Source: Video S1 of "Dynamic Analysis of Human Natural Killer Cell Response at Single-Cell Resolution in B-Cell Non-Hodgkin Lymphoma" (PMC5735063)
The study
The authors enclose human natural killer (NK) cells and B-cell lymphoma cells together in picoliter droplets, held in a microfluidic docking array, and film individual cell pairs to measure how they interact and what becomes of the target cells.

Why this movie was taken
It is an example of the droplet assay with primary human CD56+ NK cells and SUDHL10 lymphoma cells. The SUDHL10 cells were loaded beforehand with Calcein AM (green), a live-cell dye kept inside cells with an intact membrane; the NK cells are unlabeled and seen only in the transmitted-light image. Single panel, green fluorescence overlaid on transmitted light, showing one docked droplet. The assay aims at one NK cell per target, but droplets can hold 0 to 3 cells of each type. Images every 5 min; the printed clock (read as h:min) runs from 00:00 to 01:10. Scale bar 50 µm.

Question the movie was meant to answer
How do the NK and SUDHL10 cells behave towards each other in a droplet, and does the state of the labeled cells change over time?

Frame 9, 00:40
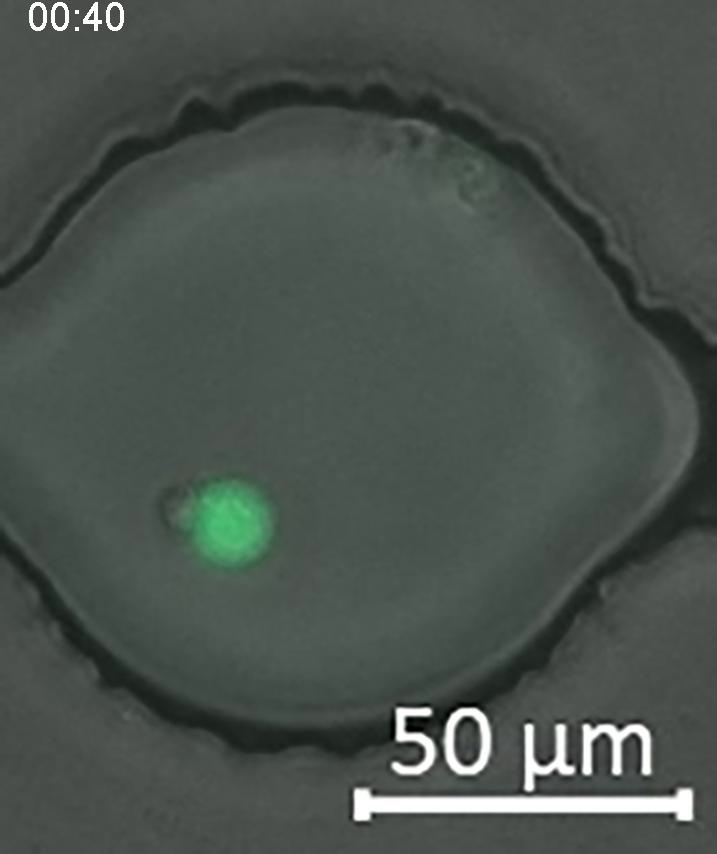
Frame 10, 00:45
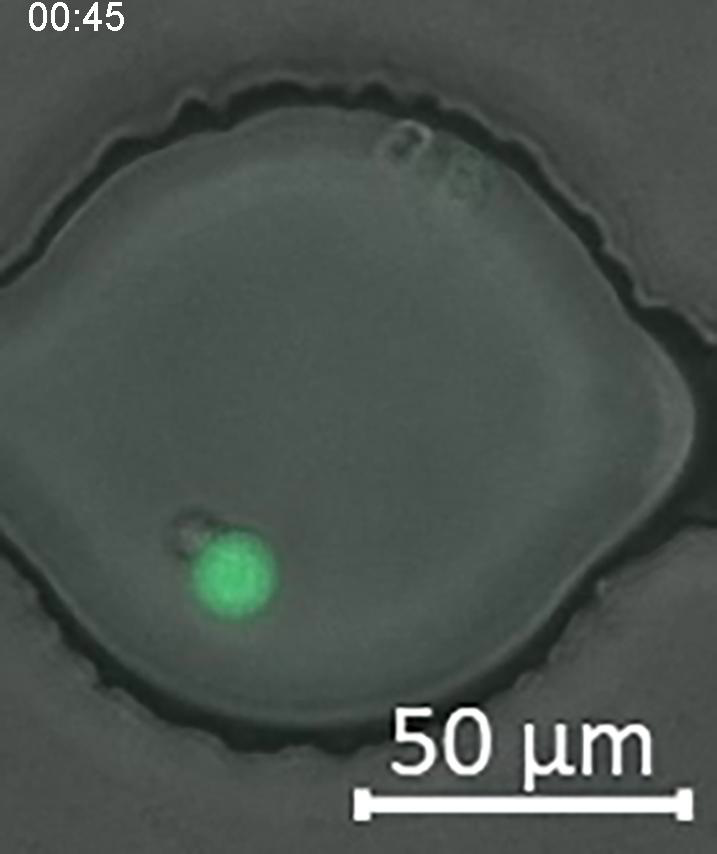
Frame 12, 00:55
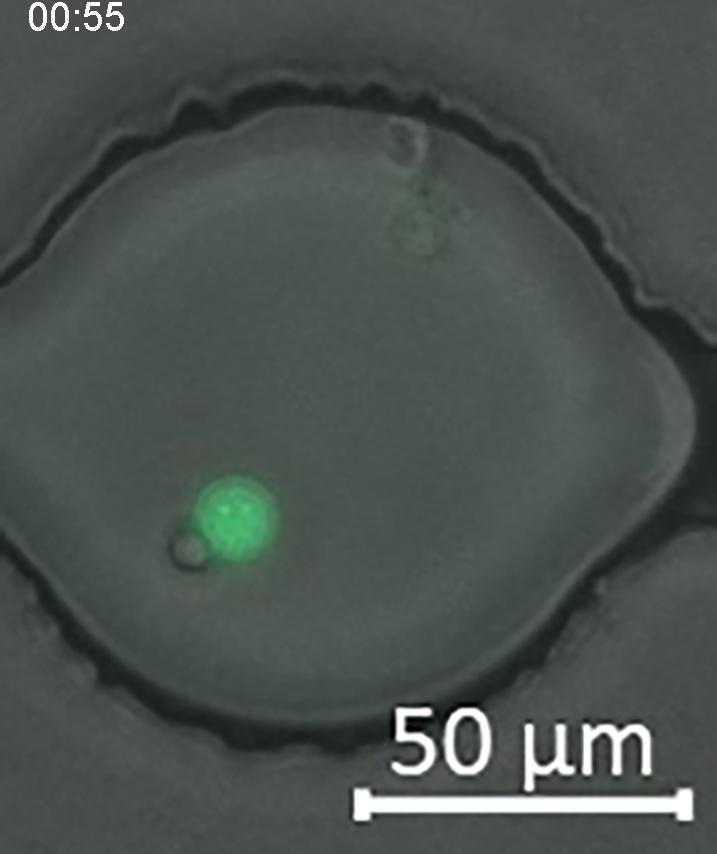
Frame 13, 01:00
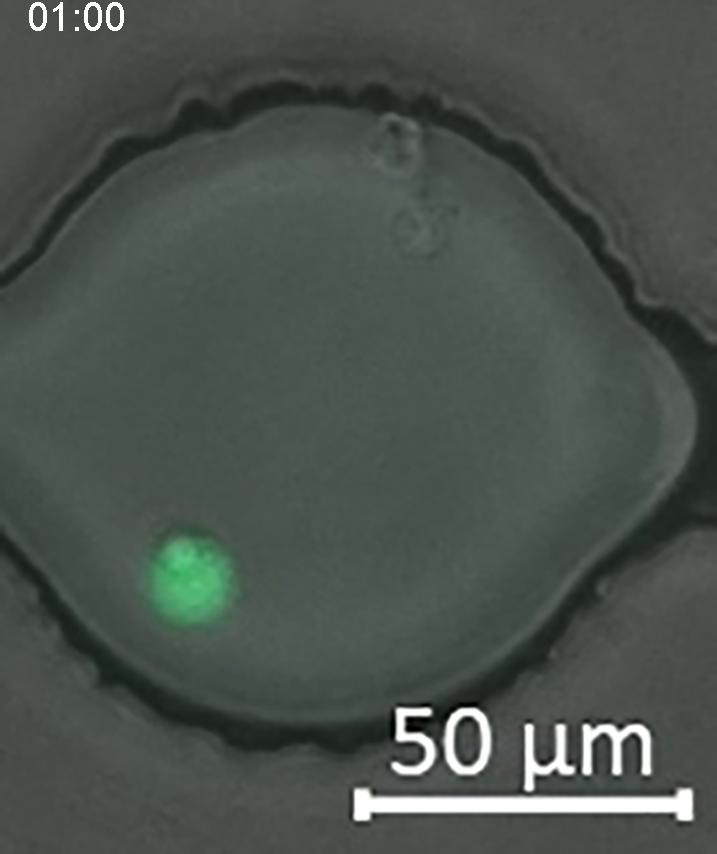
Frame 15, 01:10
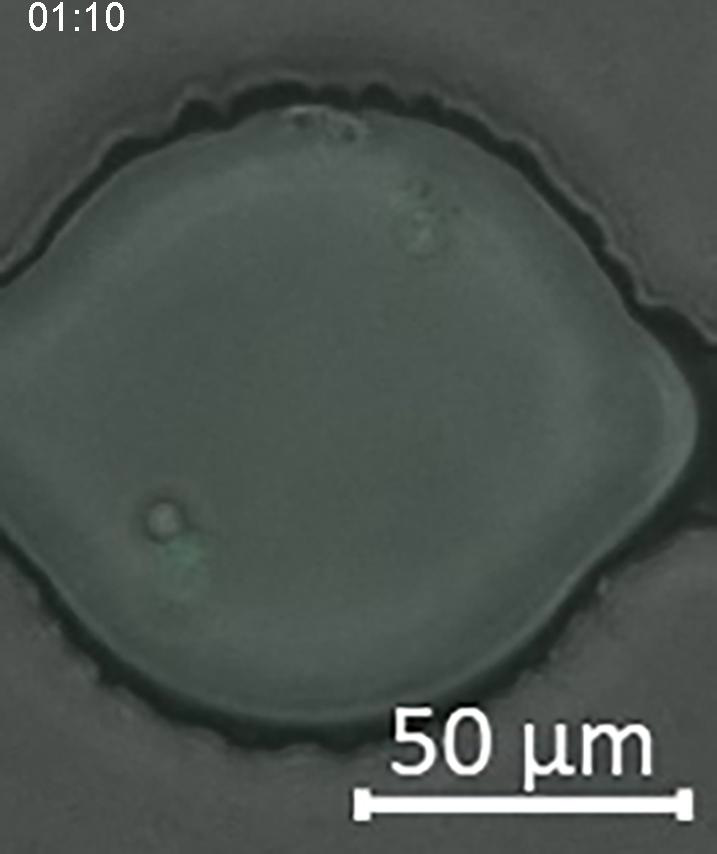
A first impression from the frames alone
Abrupt loss of membrane integrity after more than an hour of apparently tolerated contact. Frames: the target is round and strongly calcein-positive at 01:05 after association in every frame since 00:00, having faded only about 18%. At 01:10 it is a faint irregular ghost with about 4% of that signal and the small cell still beside it. No blebbing, shrinkage or gradual leak is visible beforehand. Knowledge: perforin and granzymes can permeabilise a target quickly once granules are released, while death-receptor killing or granzyme apoptosis can be slower. Inference: the long wait followed by a collapse within five minutes fits either a late decision by the NK cell or an early sublethal hit with a hidden apoptotic phase. The delay before lysis is the unexplained part, because contact predates the movie and nothing reports when the signal was delivered.

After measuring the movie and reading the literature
Lymphoma cell bursts after an hour of contact
One lymphoma cell that touched or overlapped a presumed natural killer cell in every picture for 65 minutes lost about 92-95% of its dye and its visible outline within five minutes, which is the kind and timing of death the source paper already plots for many such pairs.

This is one event in one movie. The single target that starts bright (1 of 1) touches or overlaps a smaller unlabeled cell in all 15 frames. Between 01:05 and 01:10 its green signal falls to 4.6-8.0% of the previous frame, depending on aperture and channel; the largest earlier one-step drop is 7-13%. The transmitted-light outline disappears in the same interval while the small neighbour stays sharp, so focus loss or a dropped exposure does not explain it. The remnant resembles a second target at the droplet rim that was already a ghost at the start. The droplet brightens by 0.92 luma levels at that step, as released dye would do, but this holds clearly against only 2 of 4 background regions and is not visible in chroma alone. Release by rupture is likely, with the dye and outline loss as its main support.

The cause is untested. The movie has no target-only droplet, no degranulation, caspase or propidium signal, and no view of first contact. Contact-associated NK killing is the best inference (about 0.75), since few targets die alone by 1-2 hours. But 96% of targets without visible contact also die in this assay, some from about 45 minutes, so soluble killing is a real minority rival.

Two parts of the first interpretation need trimming. The cell did fade by 19-24% beforehand, unlike the flat live traces in Fig. 2D and like some dying ones; whether that is leakage or bleaching is undecided, and my droplet-brightness test did not support leakage. Nor is the wait unusual. The paper gives mean contact-dependent death times of 66-78 minutes, 57 for single-contact pairs, individual values of about 5-195 minutes, a pair dying at 145 minutes, and long contacts ending in death. About 55% of primary-NK kills come within 10 minutes of the last contact.

Whether the NK cell decided late, struck early, or added up sublethal hits cannot be told from one membrane dye at 5-minute sampling. Nearly instant versus slow calcein loss under NK attack, without correlation to conjugation time, was described in 2010; lag phases and additive hits are described for cytotoxic T cells. All seven figures of the source were viewed, and they already contain this result. Observation confirmed, interpretation partly supported, low interest.

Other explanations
1. Contact-independent killing, possibly helped by the second small cell at the rim or the contents of the earlier lysed target. For: 96% death without contact; conditioned medium kills (Fig. 4A); NK cells secrete perforin with or without targets (Fig. 5C). Against: mean non-contact death is later, about 110 min; conditioned-medium death is near zero at 1 h and about 25% at 2 h. Individual non-contact deaths from about 45 min are plotted, so 70 min does not exclude it. About 0.17.
2. Spontaneous SUDHL10 death. For: 26% die without NK cells over 4 h. Against: few by 1-2 h. About 0.05.
3. Imaging artefact. Against: small cell still sharp, outline and dye vanish together. Under 0.03.
4. Within NK killing: late lytic hit, early hit with a hidden apoptotic phase, or summed sublethal hits. Not separable here: nothing reports when a signal was delivered.

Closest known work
Nearest: PMC5735063 (source, opened) reports and plots the same event, cells, readout and timing. Nothing observed here is left as new; only the cause of the delay is open.
PMC2980494 (passages opened): IL-2-activated NK cells on 293T in microwells at 1.5 min. Same: nearly instant complete calcein loss (>75%) as one class, partial drop with slow leakage as the other; no correlation of conjugation time with type of death. Differs: adherent targets; its fast example waits about 2 min.
PMC3945532 (passages opened): time to lytic hit from conjugation, IL-2-activated NK; different targets.
PMC8410835 (passages opened): CTL lag of 1.8 ± 1.5 h in solid-tumour targets versus <5-25 min quoted for leukocyte-lineage targets; additive sublethal hits. Differs: T cells, calcium and damage reporters.
PMC6092488 (passages opened): granzyme B, then caspase-3 about 6 min later, in HeLa attacked by NK-92-derived cells.
PMC8385055 (passages opened): hourly NK droplet assay; gradual Calcein Red AM loss without toxicity, which weakens a leak-means-damage reading.
PMC1828617 (passages opened): NK serial killing by video. PMC4820656 (passages opened): NK microwell screening.

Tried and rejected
Saturation, repeated frames, focus and illumination do not explain the loss. Swelling or shrinkage before lysis: not convincing; the larger radius in frames 13-14 is confounded by overlap in frame 13. Released dye by chroma alone: no clear step, perhaps because of colour compression (inference). Luma step fails with 2 of 4 references. Telling leakage from bleaching by droplet brightness failed. Rim-ghost measure in a check was clipped by a bad threshold; redone in a check, where it is near the detection limit after frame 8. The search for a 2013 classification of NK killing did not retrieve it.

